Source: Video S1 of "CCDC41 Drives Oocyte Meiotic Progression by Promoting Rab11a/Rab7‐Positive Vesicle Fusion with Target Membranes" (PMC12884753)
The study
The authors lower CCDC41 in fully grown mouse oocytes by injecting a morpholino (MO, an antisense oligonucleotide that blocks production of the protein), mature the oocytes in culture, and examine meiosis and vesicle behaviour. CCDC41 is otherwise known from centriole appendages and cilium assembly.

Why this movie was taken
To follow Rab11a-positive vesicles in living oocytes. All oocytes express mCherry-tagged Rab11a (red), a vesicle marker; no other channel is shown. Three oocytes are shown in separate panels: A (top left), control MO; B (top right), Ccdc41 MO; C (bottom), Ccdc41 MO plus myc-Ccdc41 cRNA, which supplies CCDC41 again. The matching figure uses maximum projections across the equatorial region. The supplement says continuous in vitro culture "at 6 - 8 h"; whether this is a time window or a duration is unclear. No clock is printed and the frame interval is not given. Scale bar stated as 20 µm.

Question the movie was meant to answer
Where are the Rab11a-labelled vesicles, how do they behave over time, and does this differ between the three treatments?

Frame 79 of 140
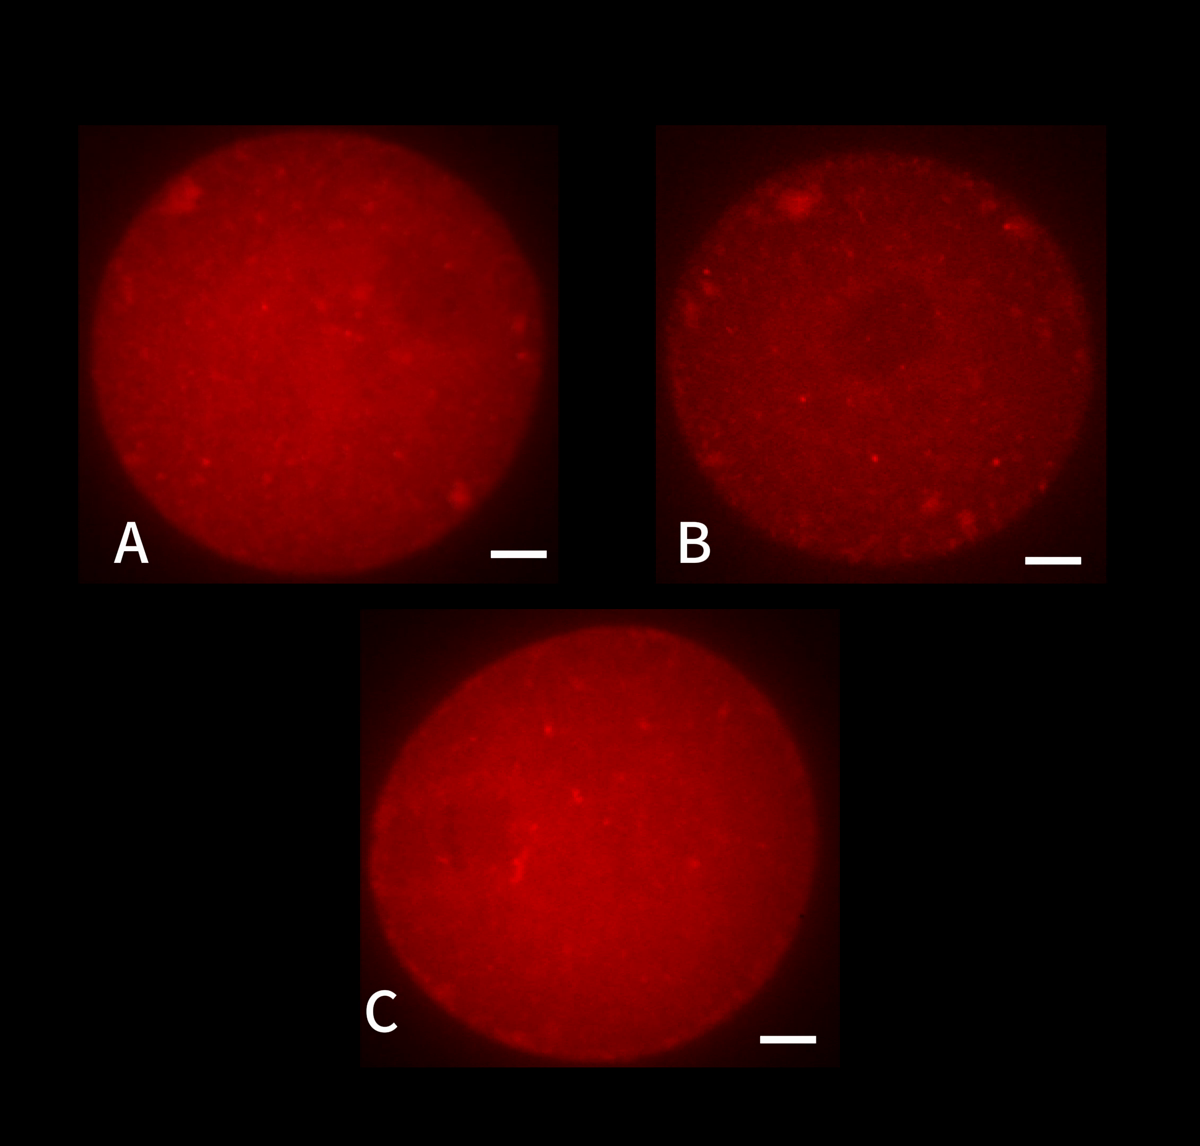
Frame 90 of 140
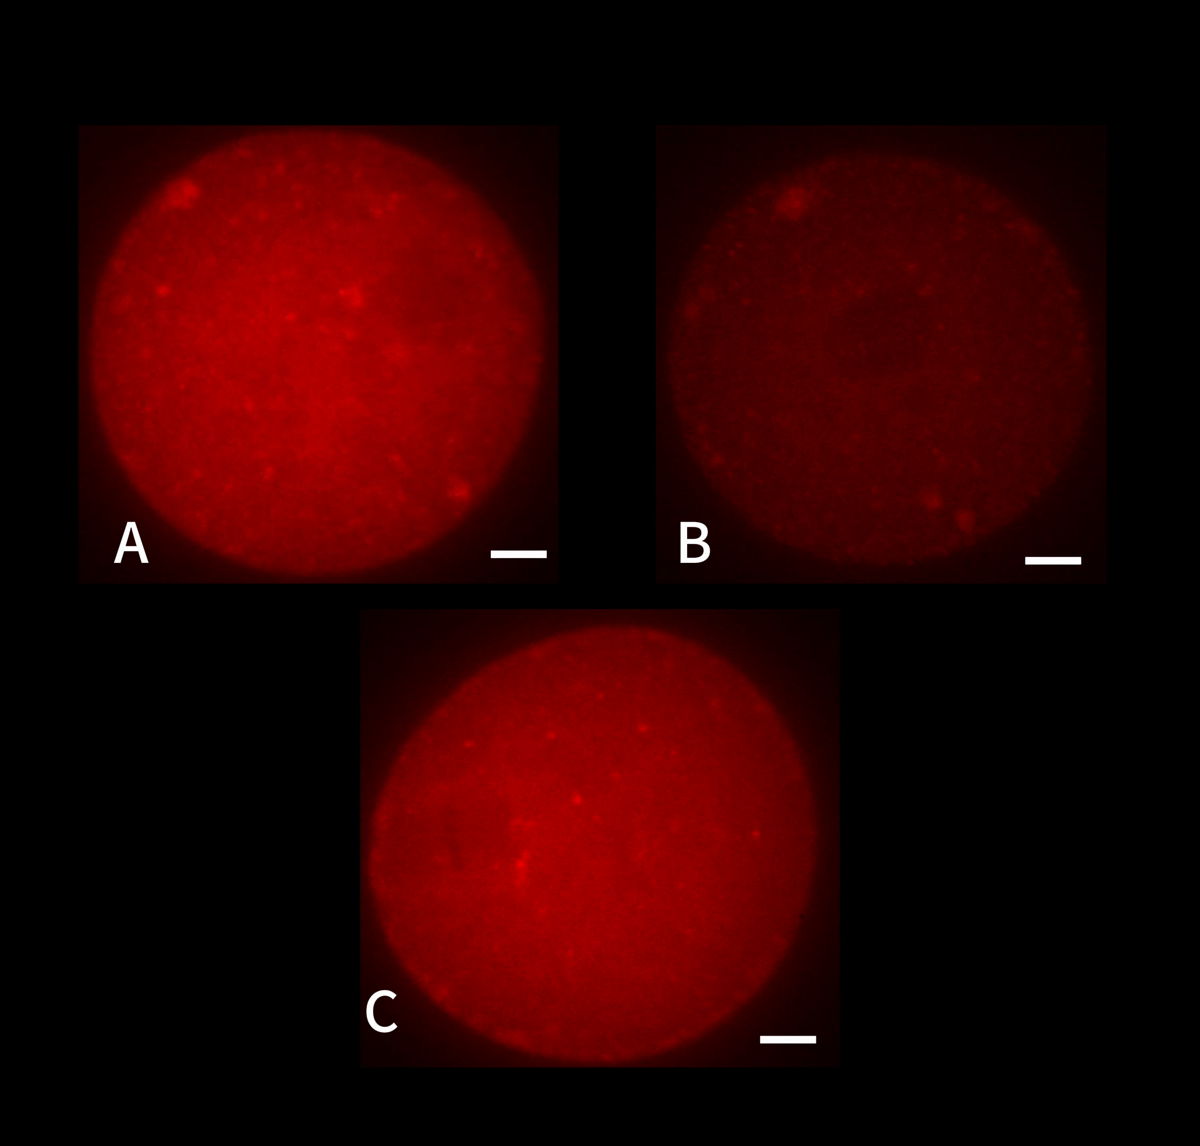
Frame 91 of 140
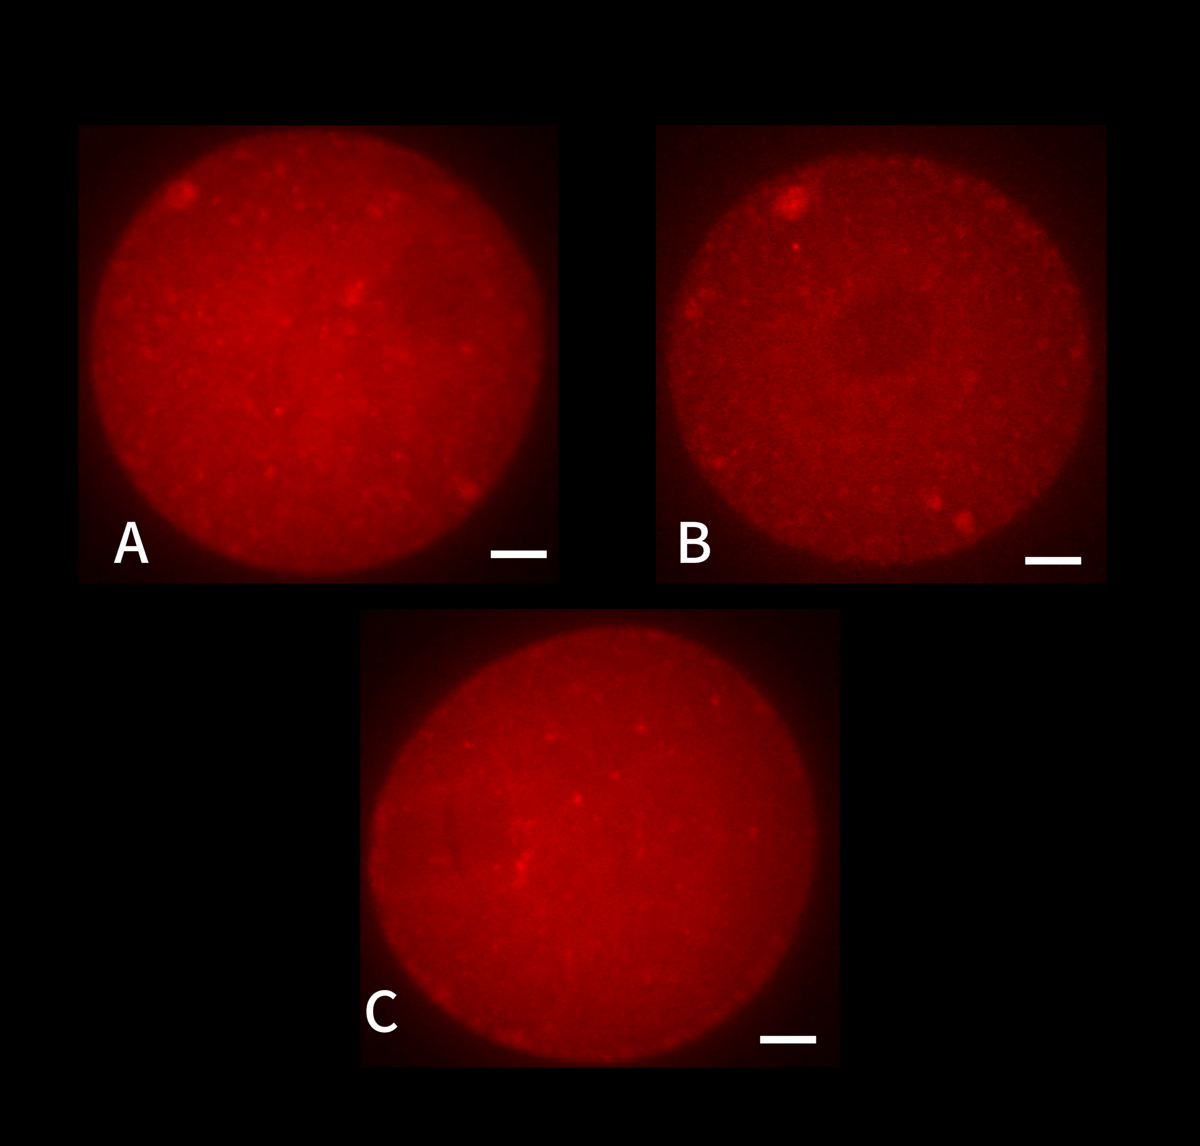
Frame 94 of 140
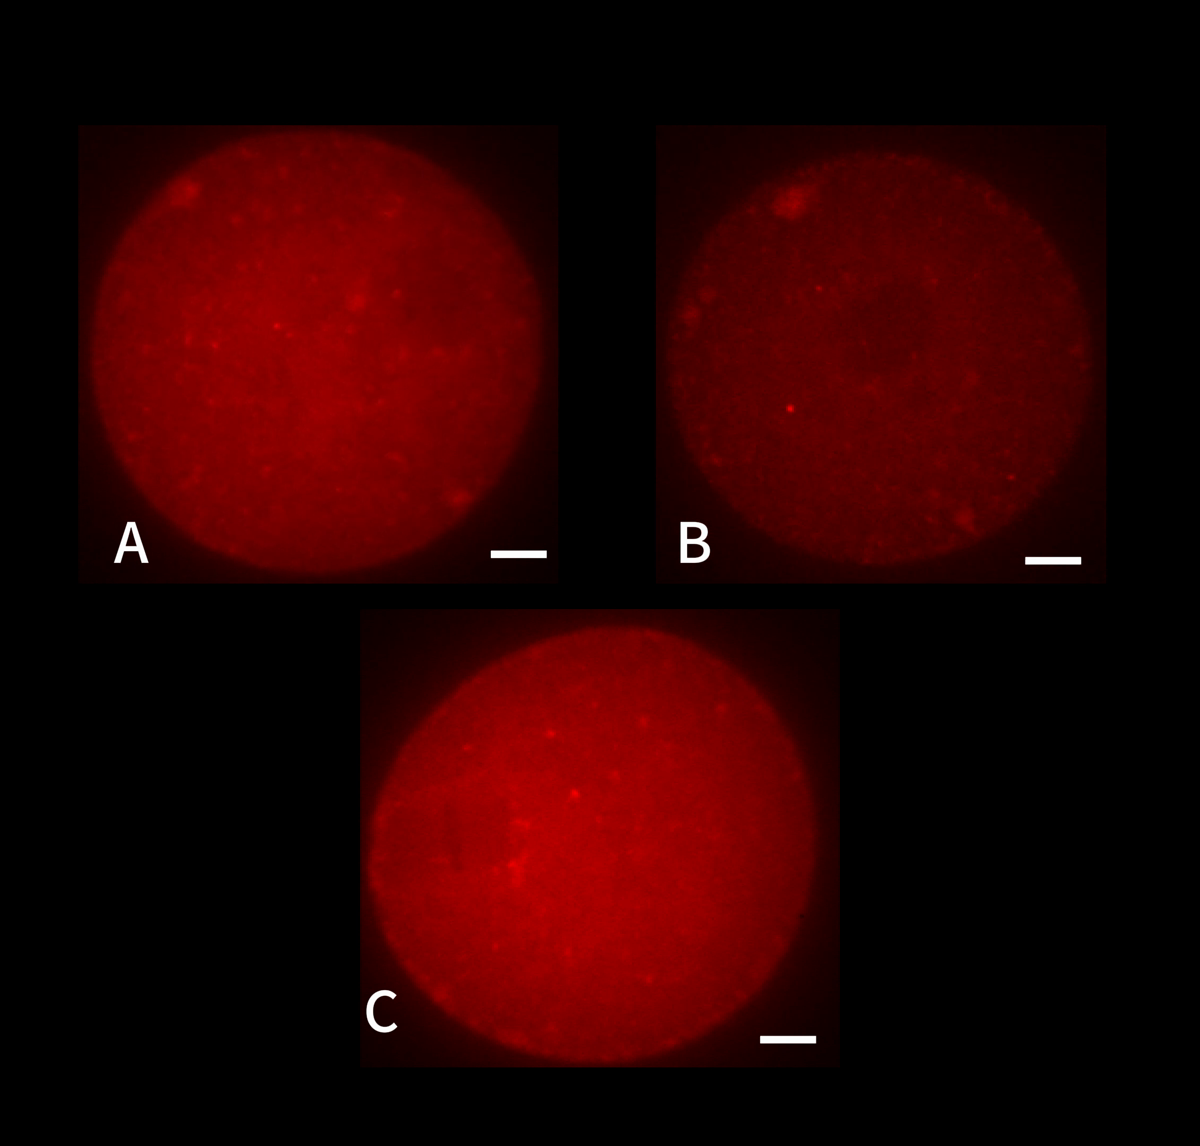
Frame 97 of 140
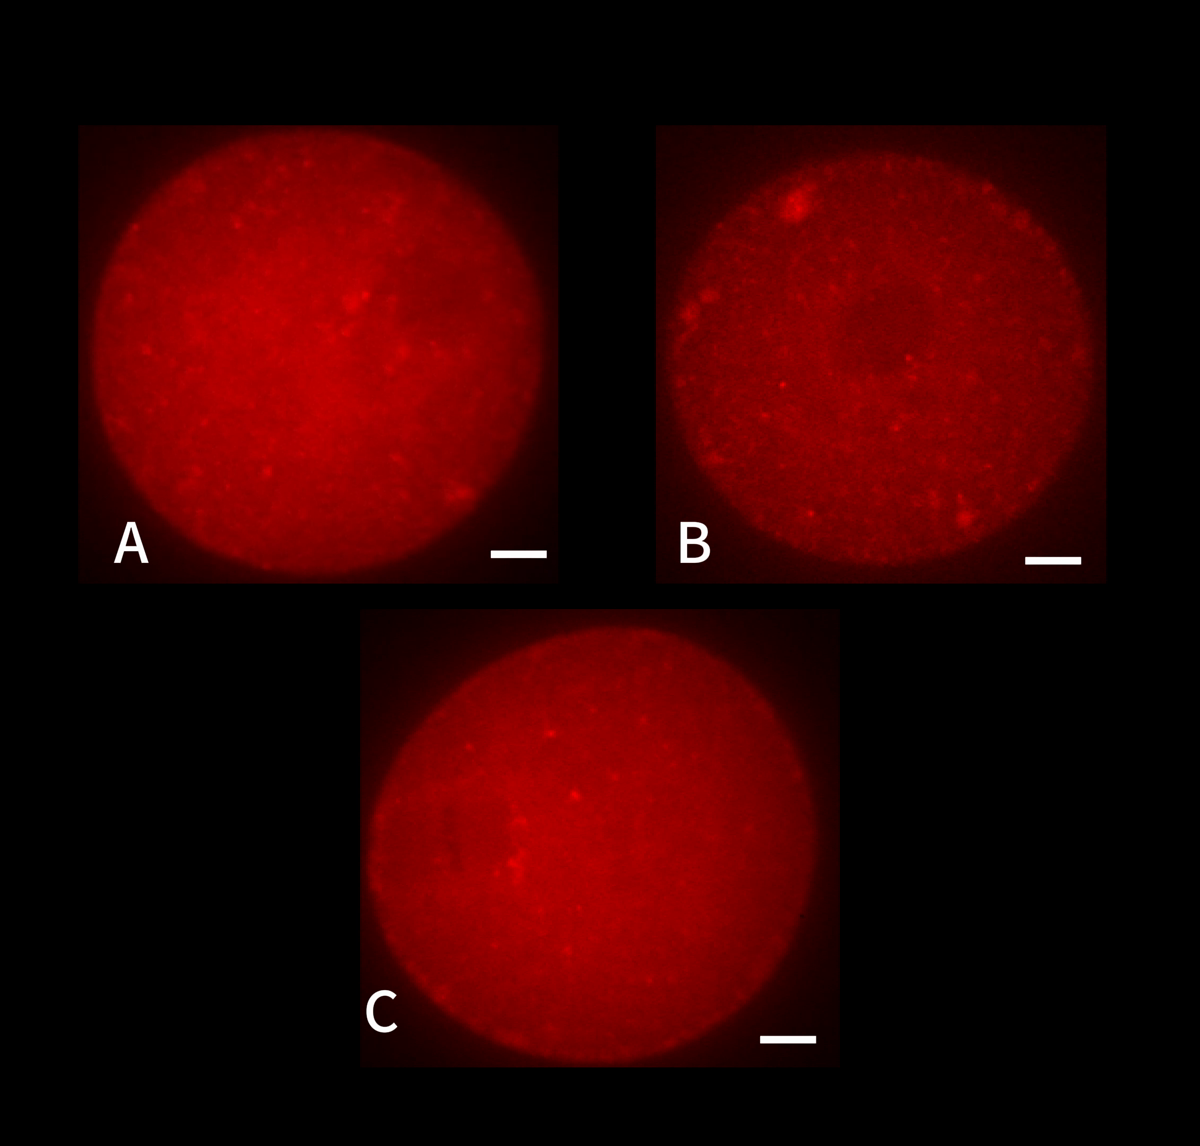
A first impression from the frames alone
Rab11a vesicles keep a lasting cluster on the cytoplasm-facing side of the presumed spindle in control and rescue, but not in the knockdown. Seen: in the rescue a streak or punctum-with-tail stays at the inward edge from the first frame to the last, though its shape changes repeatedly. In the control a compact group settles at the matching place from about frame 71 and stays while nearby puncta turn over. Knockdown puncta pause at the border, then leave. Established: earlier mouse oocyte work links Rab11a vesicles to actin nucleation and myosin Vb transport. Inference: the inward pole may capture recycling endosomes, and a protein known from centriole appendages could contribute to that capture in a cell without centrioles. Only one side is occupied in both oocytes, which would suit vesicles concentrated behind a cortical spindle. Limits: one oocyte per treatment, possible stage or orientation differences, no spindle label.

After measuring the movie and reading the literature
Vesicles gather behind egg spindle; knockdown contrast untestable
In two of three mouse eggs filmed, vesicles marked with Rab11a form a lasting group at the inward edge of the spindle-shaped clear zone, but the absence of such a group in the one knockdown egg cannot be credited to loss of CCDC41, because that egg's clear zone is central, changes shape as if turning end-on, and was apparently filmed over a different time span.

The tests that would decide cause cannot be run: there is no spindle, DNA or pole label, no second oocyte per treatment, no stage-matched knockdown and no other movie. What follows is one control, one rescue and one knockdown oocyte.

The group is real in 2 of 2 oocytes that have CCDC41. In the rescue the Rab11a-poor zone is a barrel against the cortex crossed by a dark plate, the expected shadow of a metaphase I spindle. Spots line its inner end throughout and form the strongest interior site in both halves. In the control a group builds up at the inward edge around frames 61-70 and ranks first in frames 71-140. Random boxes of equal size match its strength in 0-1% of cases, but being above threshold in every frame is common (6-19% of boxes), so strength, not mere persistence, sets it apart. Along the border, signal peaks on the inward side in both. Pole identity is likely in the rescue and weaker in the control, whose zone becomes round.

The knockdown (1 of 1) has no comparable site, and a pasted cluster would have been detected in 99-100% of frames. So the absence in the imaged plane is real, but it does not isolate CCDC41. The zone is central and goes from aspect 3.00 to 1.14, as if the spindle turned end-on (inference). Figure 4C labels this oocyte 04:00-06:00 and the others 05:00-06:00. Two facts go against an orientation-and-stage account: in frames 1-45 the zone lay in the plane and still had no cluster, and the control kept its cluster while its own zone rounded. Whether the outer end is also occupied cannot be read, because it meets the bright cortex.

The paper uses the movie for membrane fusion; the passages read do not mention the group, though unmarked spots are visible in its control and rescue panels. It finds CCDC41 absent from pericentrin-positive MTOCs. The nearest opened result is GM130 at mouse oocyte spindle poles (PMC7327073). What remains new is a live Rab11a group at the inward end in two oocytes, and unopened Rab11a oocyte papers may already show it.

Verdict: a real vesicle group of a familiar kind. Mismatch of position and stage (about 60%) or an indirect effect of failed migration or defocused poles (about 20%) are likelier than a specific CCDC41 role (about 7-8%).

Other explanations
1. CCDC41 helps hold Rab11a vesicles at the inward pole (first reader): about 8%. For: present in 2 of 2 oocytes with CCDC41, absent in 1 of 1 without; CCDC41 co-precipitates with Rab11a and eGFP-CCDC41 gathers in the putative spindle region at MetI. Against: CCDC41 is absent from pericentrin-marked MTOCs; GM130/CCDC41 foci look scattered at MI in Fig 1B; position, orientation and stage are not matched.
2. Indirect effect: knockdown defocuses poles (about 30% of MetI oocytes against about 17%, read by eye from Fig 3E) and reduces migration, so there is no compact pole or trailing side to collect vesicles: about 20%. Fits B in frames 1-45; cannot be separated from stage.
3. Crowding or chance: slow large vesicles happen to rest beside the excluded zone: about 10%. For: other interior sites last as long, and 6-19% of random boxes are also above threshold in every frame. Against: strength is matched by at most 1% of random boxes, and the border signal peaks on the inward side in 2 of 2.
4. Filter, projection or brightness artefact: under 5%. Raw brightness at the top sites is 1.26-1.40 x interior median; other stretches of the same dark border give no comparable score.
That only one side is occupied is not testable: the outer end in C lies in the bright cortex and the outward sectors in A do too.

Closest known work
Nearest opened: PMC7327073 (passages): GM130 and Hfm1 accumulate at mouse oocyte spindle poles in MI and MII. Same: vesicle/Golgi marker at the pole. Differs: fixed cells, both poles, not Rab11a, different gene.
PMC8450121 (passages): RAB14 at the spindle periphery, GM130 at spindle periphery and poles; GM130 signal lower after RAB14 knockdown. Differs: fixed, not Rab11a.
PMC6959240 (passages): mitochondria gather at the back half of the migrating mouse spindle; ER stays close; GFP-Rab11a endosomes tracked for speed. Differs: no Rab11a pole cluster in the passages read.
PMC8933627 (passages): Rab11 endosomes associate with mitotic centrosomes; cites Hehnly & Doxsey 2014 for pericentrin and gamma-tubulin on recycling endosomes in metaphase. Differs: somatic and zebrafish cells with centrioles.
PMC10811507 (passages): Arf1/GM130 in oocytes; nothing on Rab11a at poles in those passages.
Left as new: a live, lasting Rab11a group at the inward end of the presumed spindle in 2 oocytes, appearing mid-movie in one. Schuh 2011 (PMC3783939) could not be opened and the Rab11a spindle-positioning paper was not found; either may already show it.

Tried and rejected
Global-threshold segmentation of the dark zones failed on A and in several B blocks and was replaced by a polynomial-background Otsu version, which still leaks in A between frames 11 and 100 and in 131-140; those A shapes are not used. The first persistence map was dominated by the cell edge and was replaced by a masked, interior-only ranking. Persistence in every frame was dropped as the main argument after the random-box test. A bright spot inside the rounded B zone in frames 131-140 was considered as a pole seen end-on, but it lasts only about ten frames. Early control zone ends score 2.2-5.2 at fixed points, so early control pole-end signal is not excluded; these points lie near the cortex and the zone moves, so they were judged uninformative. Fig 4C could not be matched to movie frames by correlation because figure files are not available to the scripts.

